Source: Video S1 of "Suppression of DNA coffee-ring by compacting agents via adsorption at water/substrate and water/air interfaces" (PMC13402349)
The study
The authors add positively charged agents, poly-L-lysine (PLL) or spermine, to solutions of DNA, a negatively charged polymer, and test how this changes the state of the DNA in solution and the pattern it leaves when a small drop dries on glass. No cells are involved.

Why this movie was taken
It shows the DNA in bulk solution before any drying. Purified λ-phage DNA (48.5 kbp, 25 µg/mL) in deionized water is stained with the fluorescent dye YOYO-1 (0.13 µM), so bright signal is DNA. It was filmed by fluorescence microscopy in 10 µL drops on a glass cover slide, with a 100× oil objective, in greyscale. After a title card, real-time clips at increasing PLL concentrations are expected one after another; the final frame is labelled 300 µM PLL, with the label left of the image. PLL concentrations in the paper are given as charge. The scale bar in the final frame reads 50 µm. The frames supplied show no clock, and the frame interval is not stated.

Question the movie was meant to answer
Do the appearance, size and motion of the DNA in solution differ between PLL concentrations, and if so, how?

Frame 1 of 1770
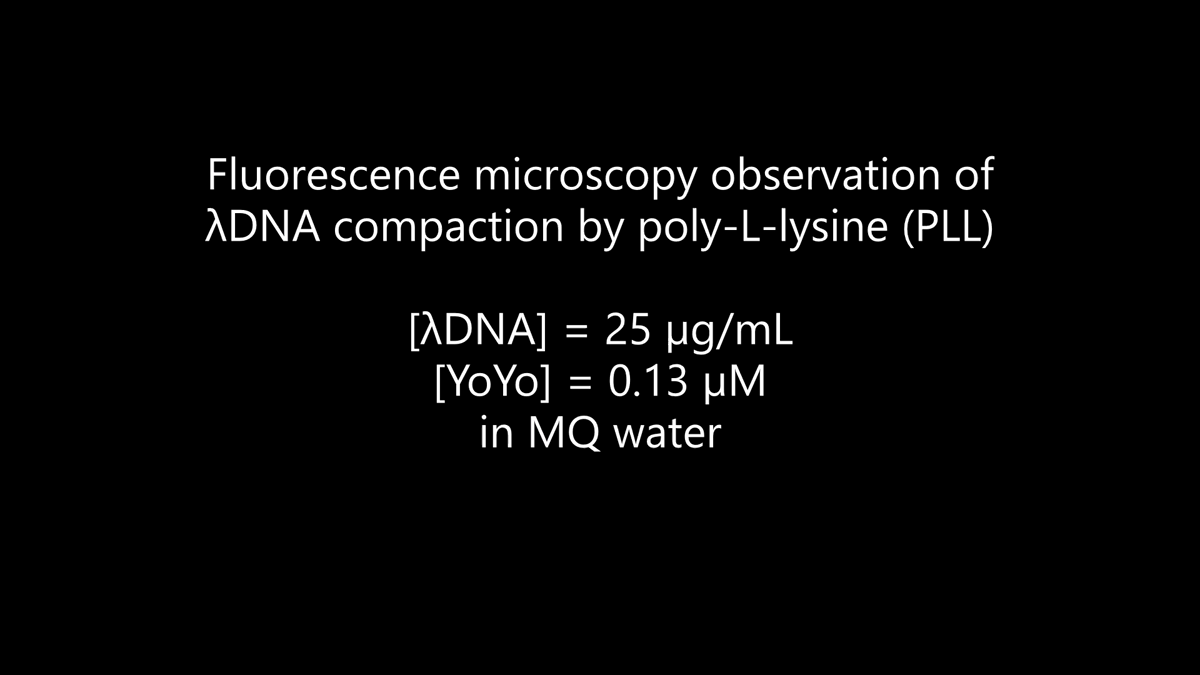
The system is purified λ-phage DNA in water: double helices of 48.5 kbp, each about 16 µm long if stretched out, with a negative phosphate on every nucleotide. In deionized water few small ions screen these charges, so each chain should repel itself and form a loose, swollen coil that thermal motion constantly reshapes. At 25 µg/mL I estimate roughly one molecule per 2 µm³, so neighbouring coils probably overlap and may look like a diffuse haze rather than separate molecules. YOYO-1 fluoresces strongly once bound to DNA; at 0.13 µM it is sparse, about one dye per 300 base pairs.

The experiment adds PLL, whose lysine side chains carry positive charge. PLL can neutralize the phosphates, release their counterions and bridge DNA segments, collapsing single chains or joining several into aggregates. The DNA carries about 76 µM phosphate, so 300 µM PLL charge would be nearly a fourfold excess, possibly enough to reverse the sign of the complexes. Size, brightness and Brownian motion should help separate these outcomes.

No DNA is visible yet: this title card gives only the recipe. Its word "compaction" is the authors' interpretation, which the clips still have to support.

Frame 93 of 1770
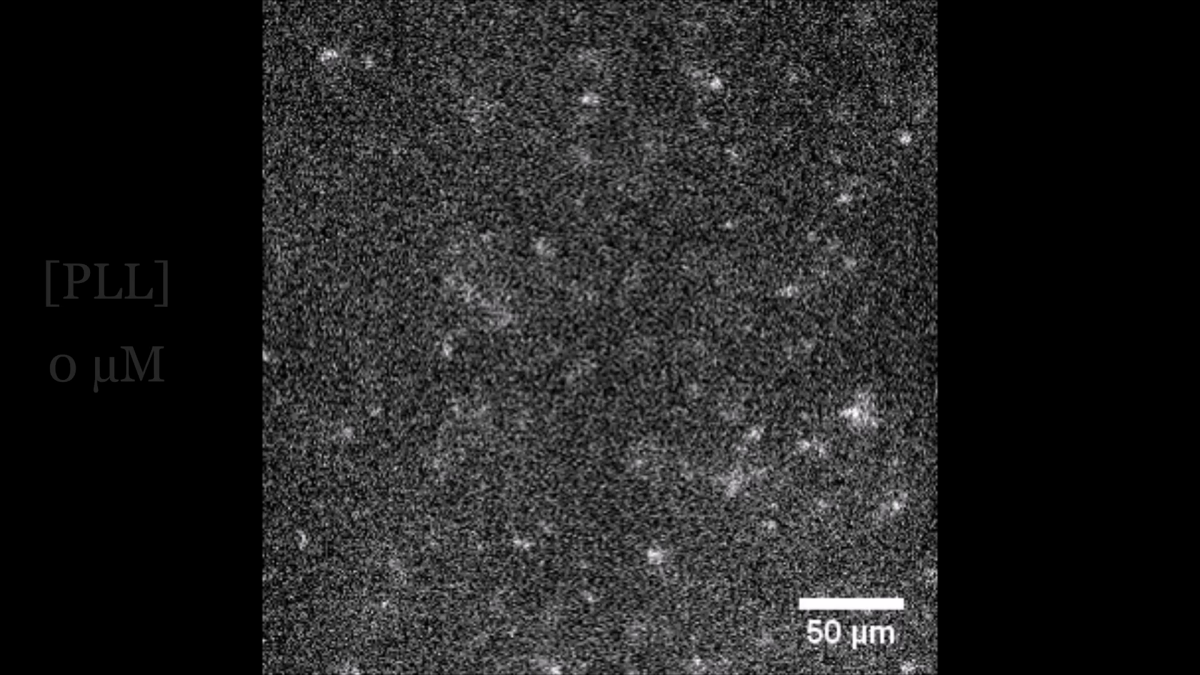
Without PLL, the DNA is mostly dispersed: the 0 µM clip shows a faint, grainy haze with a few dozen dim patches, some small and fairly compact, others ragged, with blurred edges. This fits loose, self-repelling coils, and it is the baseline for judging any collapse.

My density estimate predicts thousands of molecules in focus, so the visible patches must be a small minority. Most DNA probably lies in the haze, as I expected, although camera noise also contributes. The patches could be coils that took up more YOYO-1, chance overlaps or entangled clusters, so even the compact ones don't show that DNA has condensed.

By the scale bar, many patches span about 5–10 µm and the largest nearly 20 µm, well beyond the 1–3 µm usual for a relaxed λ coil. They may hold several molecules, but the implied field of about 320 µm is unusually wide for a 100× objective, so I would trust relative sizes only. One frame cannot show motion.

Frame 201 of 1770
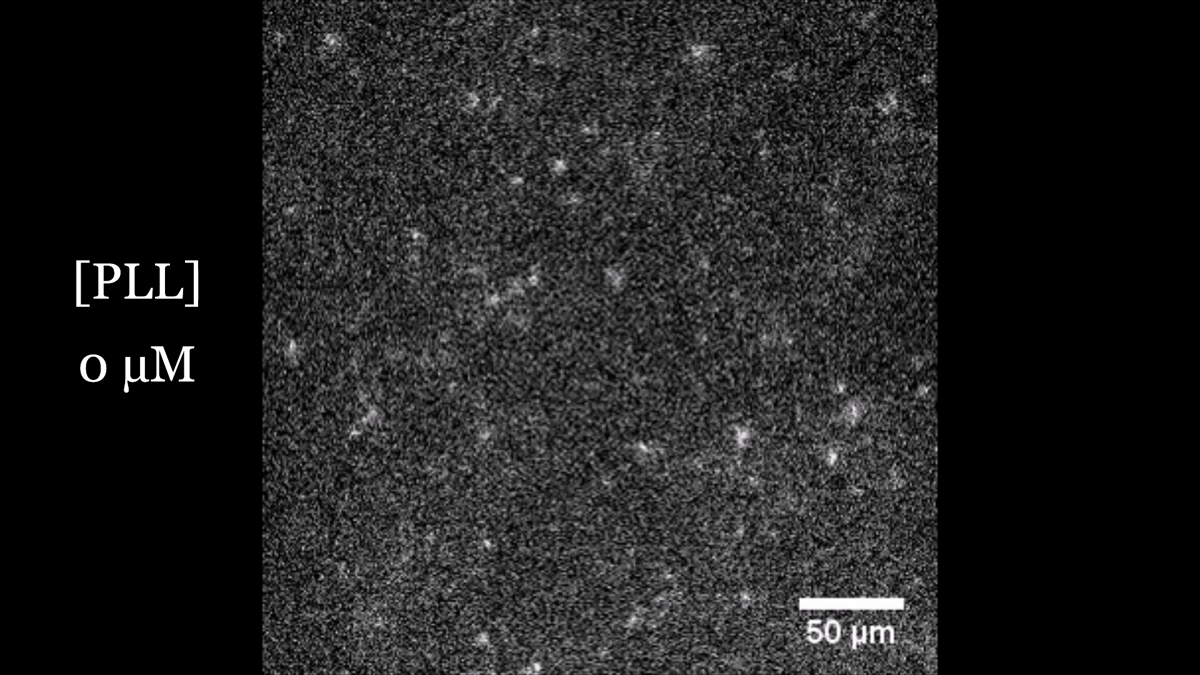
Without PLL, the DNA stays dispersed and mobile, and the clip now shows the motion a single frame could not. The ragged patch at the right persists throughout but keeps changing outline, at times drawn out and at times gathered into brighter spots. The one left of centre also loosens into a short row of spots. Such reshaping without lasting contraction fits flexible, self-repelling chains bent by thermal motion, although noise and focus changes add to it.

The few patches that can be followed for long wander by roughly 5–10 µm on the scale bar, in different directions, and the average displacement is close to zero. No uniform flow therefore carries the DNA, and Brownian motion is the likely cause. Many smaller patches appear or fade, probably by moving through the focal plane.

The haze dims by about a tenth, as expected if the dye bleaches, so part of it is real fluorescence, probably from out-of-focus DNA, and not just camera noise. The number of visible patches shows no comparable loss and the mix of compact and ragged ones shows no clear trend, so this is a fluctuating baseline without progressive condensation.

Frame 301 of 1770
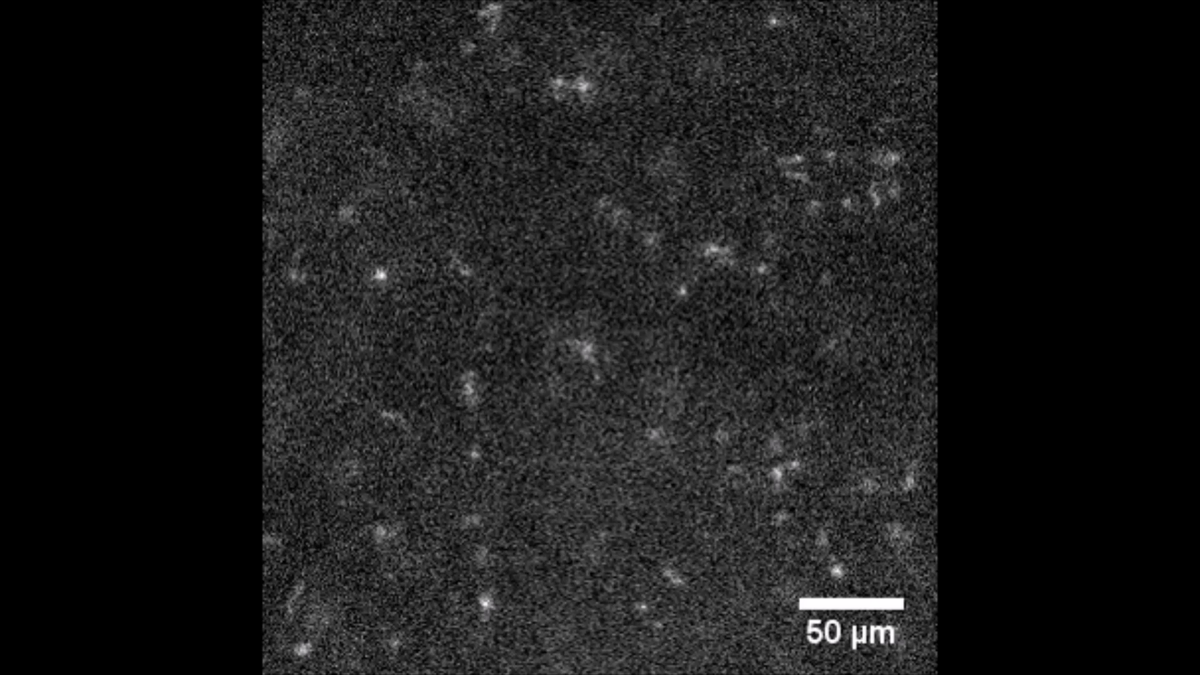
Without PLL, the DNA keeps fluctuating to the end of its clip without condensing. The persistent right-hand patch stretches out, gathers into a brighter spot and dims again, so its contraction is reversible, as expected of a loose coil or entangled cluster jostled by thermal motion, with focus changes contributing.

The movie then cuts to what is probably the next PLL sample. Its label has not appeared, so I can't assign a concentration, and these are different molecules, not the earlier ones responding.

DNA here shows a mixture of forms: tight bright spots, short curved strands up to about 15 µm on the doubtful scale bar, and blurred patches probably out of focus. If PLL is present, many chains evidently remain extended, so collapse is at most partial. The DNA stands out more from a smoother, darker background. PLL could have gathered DNA out of the haze, but the finer noise suggests different camera or contrast settings, so brightness alone can't show this.

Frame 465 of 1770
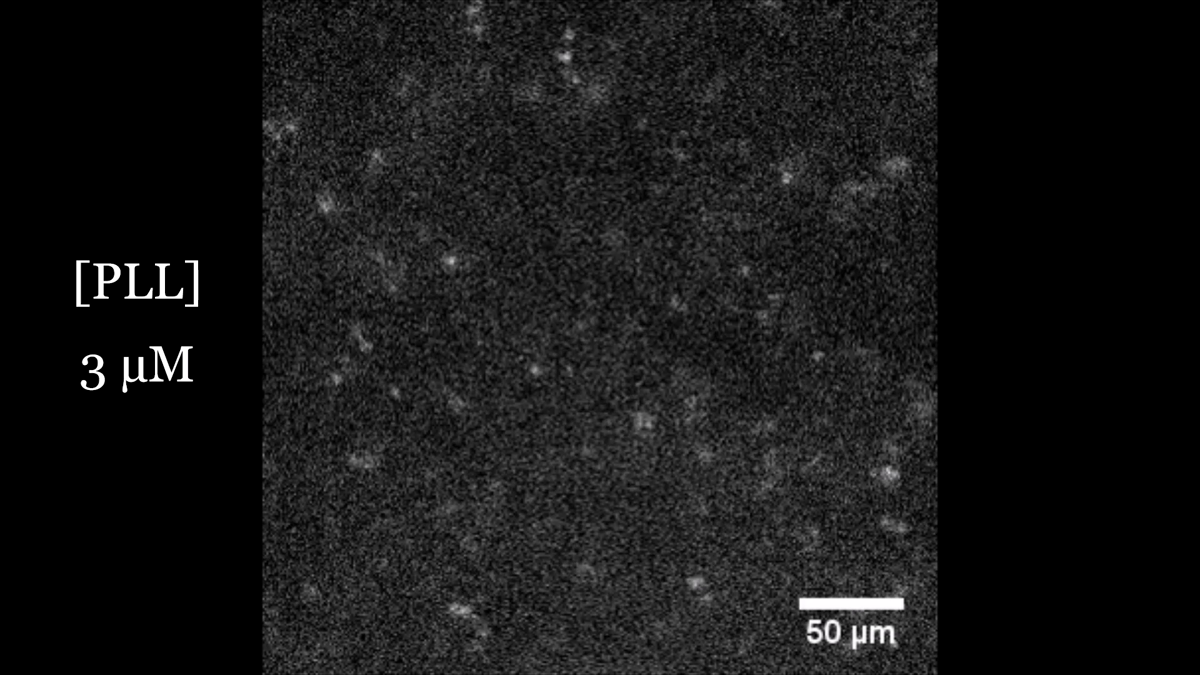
At 3 µM PLL, most DNA still behaves as loose, fluctuating coils. The label now identifies this clip, which appears continuous with the unlabelled frame I described last. Against about 76 µM phosphate, 3 µM PLL charge can pair with only about 4%, so most of the repulsion along each chain should remain. That also makes it unlikely that PLL cleared the haze, so camera or contrast settings better explain the darker background.

One object near the lower edge can be followed through the interval and shows the flexibility. It begins as a bright spot, opens into a bent strand and then a diffuse patch, gathers into a tight spot for much of the middle, loosens and gathers again, and finally opens into a short, tailed strand. The ragged central patch likewise spreads, contracts and fades. Compactness is therefore reversible, and repeatedly so, as expected of thermal bending, with focus changes contributing.

PLL might still collapse a few chains by binding them unevenly, but I see no growing population of lasting compact spots. The forms look more distinct than at 0 µM, but their motion is not clearly different: the DNA pattern loses its likeness to itself about as fast as without PLL.

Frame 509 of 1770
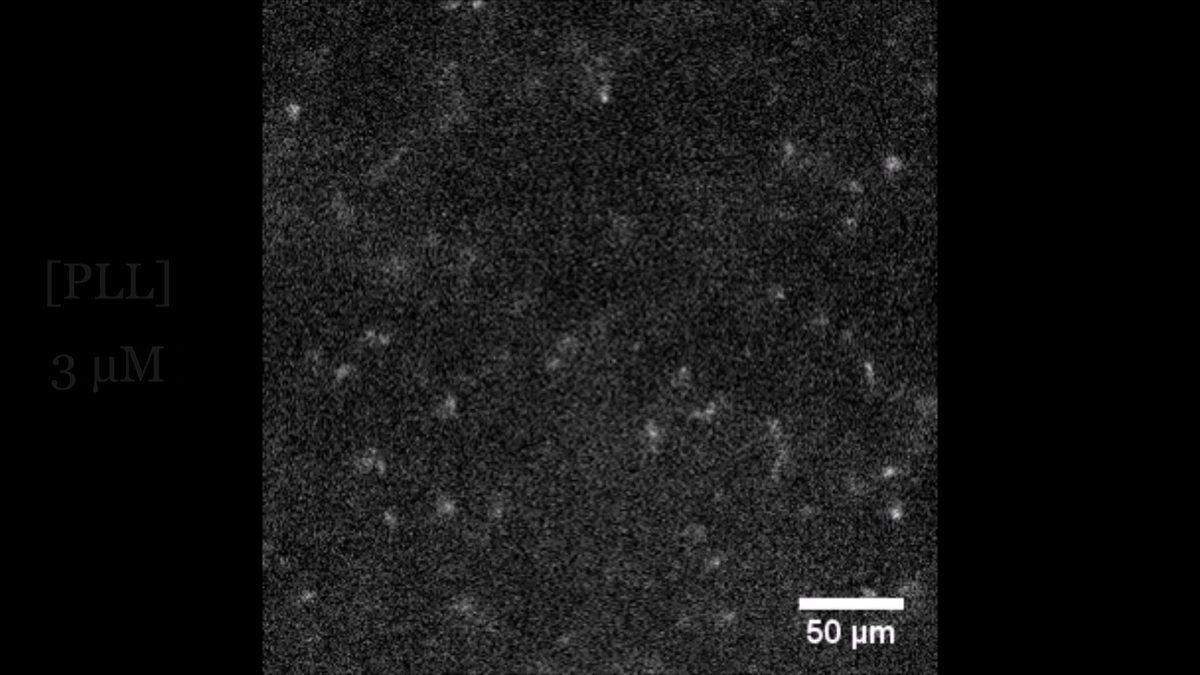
At 3 µM PLL, DNA remains flexible and mostly uncondensed to what is probably the end of this clip, as the label is fading. One molecule or small cluster in the upper left gathers into a compact spot, then opens into a faint streak about 20 µm long on the scale bar. Near the right edge, a short strand appears to draw out to roughly 30 µm and is shorter again by the last frame. A collapsed globule held by PLL bridges should not open so readily, so these chains probably bend and stretch by thermal motion, perhaps helped by weak local flow.

At 30 µm, the strand is nearly twice the length of fully stretched λ DNA, so either molecules are joined or the scale bar overstates size, as I suspected.

Two bright spots at the right edge barely move. They might be more compact, heavier or stuck to the glass, but they are too few to indicate condensation.

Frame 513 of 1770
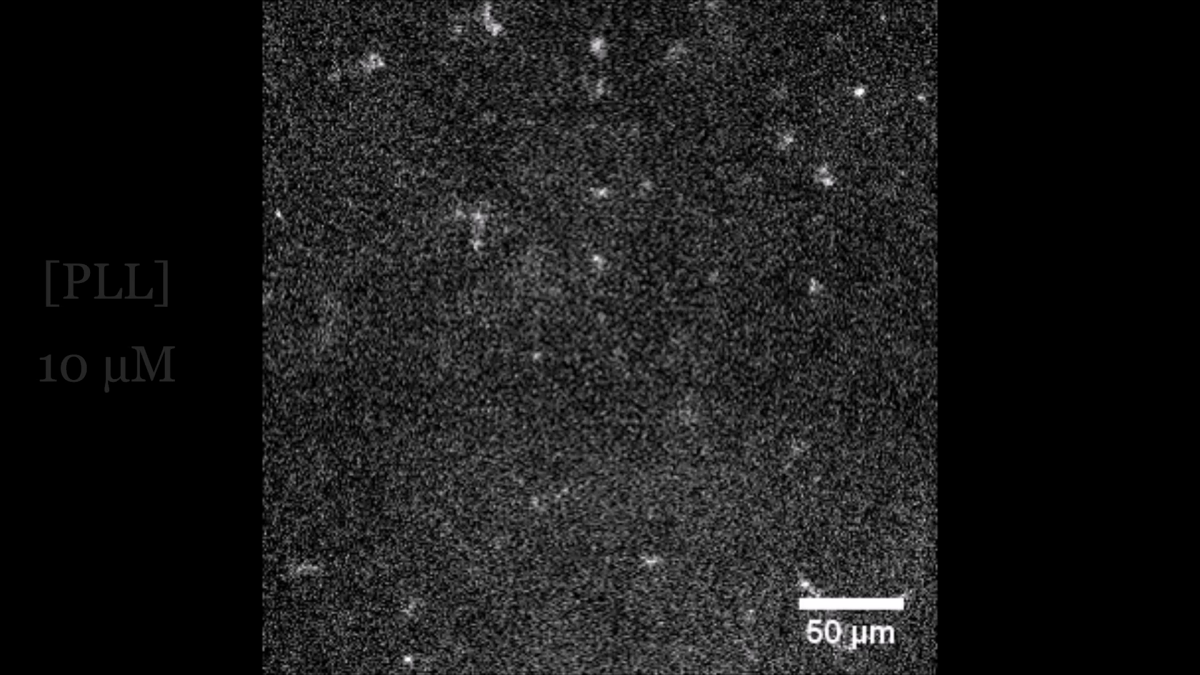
At 10 µM PLL, at least some DNA remains open and flexible. This is a new clip with different molecules, so the change from 3 µM is not a response by the earlier chains. PLL charge could now pair with about 13% of the phosphates, probably too little to remove most of the repulsion along each chain. A strand left of centre fits this: it shifts from a hook to a branched shape, still spanning almost 20 µm on the doubtful scale bar, while a compact patch near the top left spreads into a ragged one.

A few spots, notably one at the upper right and one at the lower edge, stay small and bright. They could be chains locally collapsed by unevenly bound PLL, but coils seen end-on or stuck to the glass would look similar, and these few frames cannot show whether they last. Fewer patches stand out than at 3 µM, yet the stronger noise suggests different camera or contrast settings, so I wouldn't infer that DNA has aggregated.

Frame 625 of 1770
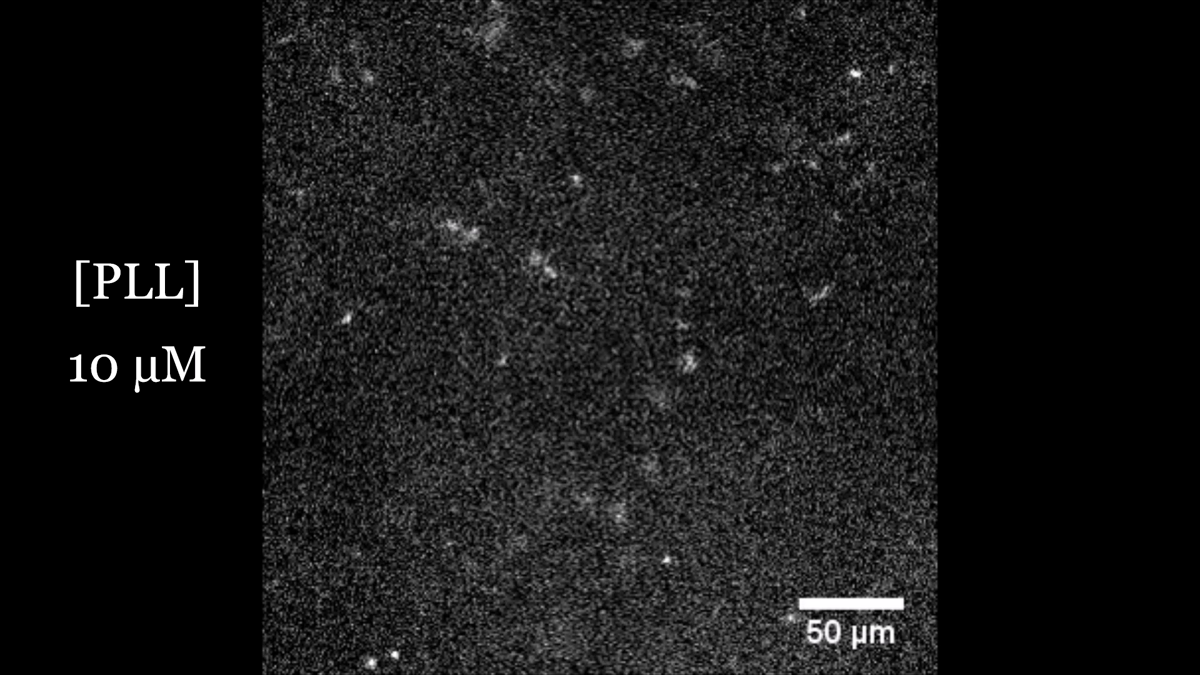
At 10 µM PLL, two kinds of DNA seem to coexist: many chains that keep reshaping and a few that stay compact. The strand left of centre gathers from a branched form into a bright knot by mid-interval, then loosens and is replaced by a two-lobed patch that may be the same DNA. Thermal motion readily reopens such coils, so little PLL bridging can be holding them.

The upper-right spot instead stays small and bright in nearly every view while wandering several micrometres on the doubtful scale bar. That makes both sticking to the glass and an end-on coil, which I suggested earlier, less likely. A spot near the left edge also stays tight for much of the interval, then blurs and returns, probably through focus.

In other work, single DNA chains often collapse nearly all-or-none, so such mixtures can occur with little condensing agent. Sheared fragments could look the same, and the compact spots remain few, so most visible DNA is still uncondensed.

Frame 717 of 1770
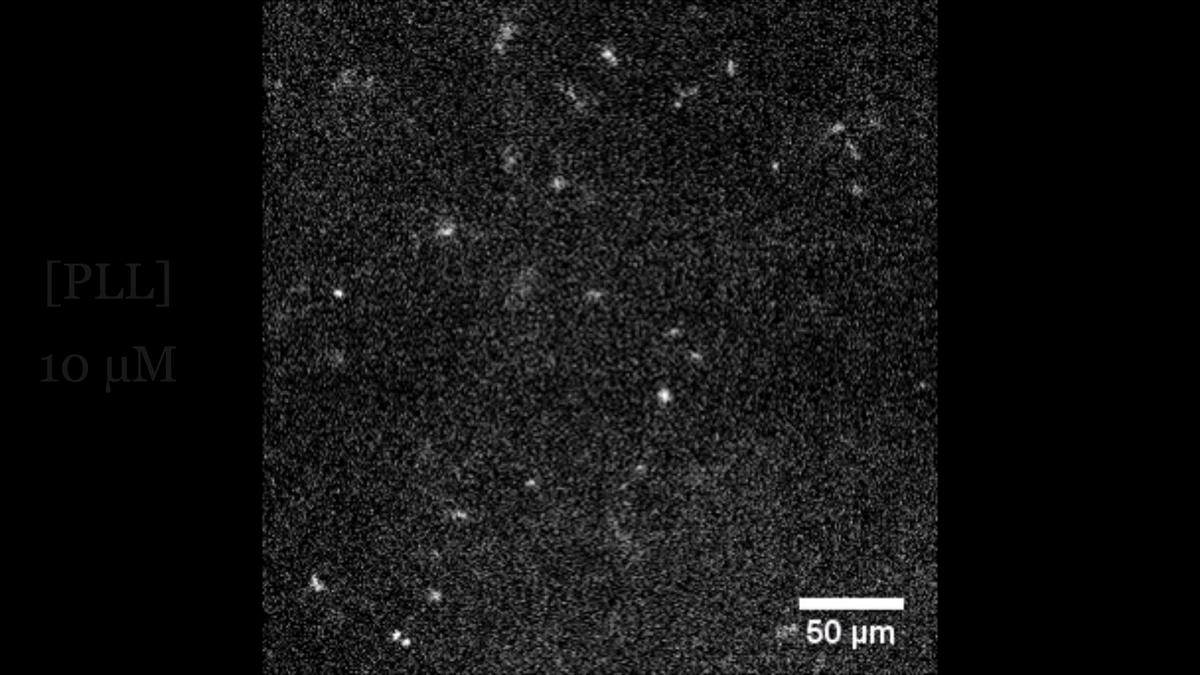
At 10 µM PLL, the DNA ends its clip, as the label fades, still a mixture: mostly flexible coils, with a few spots that stay compact. The patch left of centre changes between two lobes and a short streak, then gathers into a bright spot that stays fairly small to the end. The patch beside it does the reverse: two lobes gather into a bright knot, which then spreads into a diffuse patch. Neighbouring coils thus contract and expand independently, as thermal motion would make them.

The upper-right spot, compact for so long, loosens soon after the start of this interval into a ragged patch and fades. It was probably a loose coil held tight for a while, not a collapsed globule. The spot near the left edge instead drops out briefly, then stays small and sharp to the end while wandering more than ten micrometres on the doubtful scale bar. A spot near the lower edge stays equally sharp throughout. These two are better candidates for a mobile globule or short fragment.

The lower-edge spot has a companion that blurs out of focus and returns, if it is the same particle, so that the two end almost touching. PLL could bridge them, but they had been well apart shortly before, so chance approach or overlap in depth is equally possible. Compact DNA remains a minority, without clear aggregation.

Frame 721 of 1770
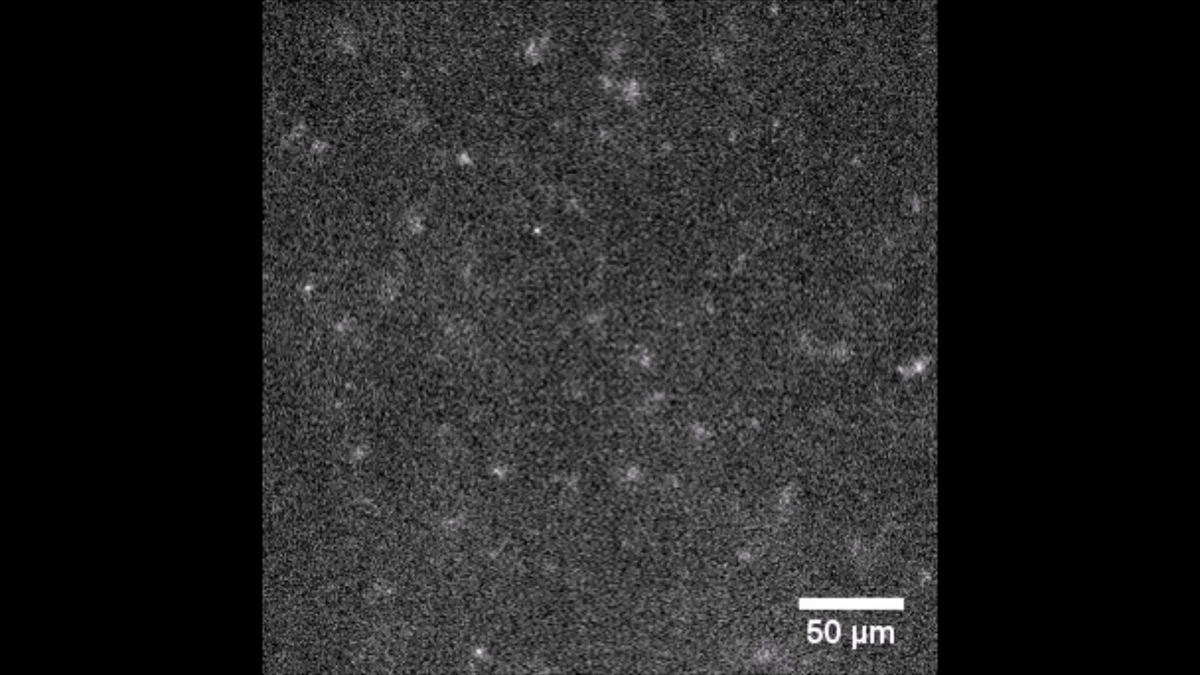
The DNA in what is probably the next PLL sample is still largely loose. The movie has cut to different molecules, so nothing here is a response by the 10 µM chains. No label has appeared. If the series continues in roughly threefold steps, this would be about 30 µM, enough PLL charge to pair with some 40% of the phosphates. That should weaken self-repulsion noticeably, yet it is well short of neutralization, and collapse usually needs most of the charge neutralized.

Most visible DNA fits that picture: dim, blurred patches, plus a faint curved strand right of centre spanning about 20 µm on the doubtful scale bar. A few spots are small and tight, notably one above centre and one near the left edge. They could be collapsed chains, fragments or briefly contracted coils, and a single view cannot separate these. The brighter haze need not mean more dispersed DNA, since camera or contrast settings may differ again. The useful test is whether the tight spots stay compact as they move.

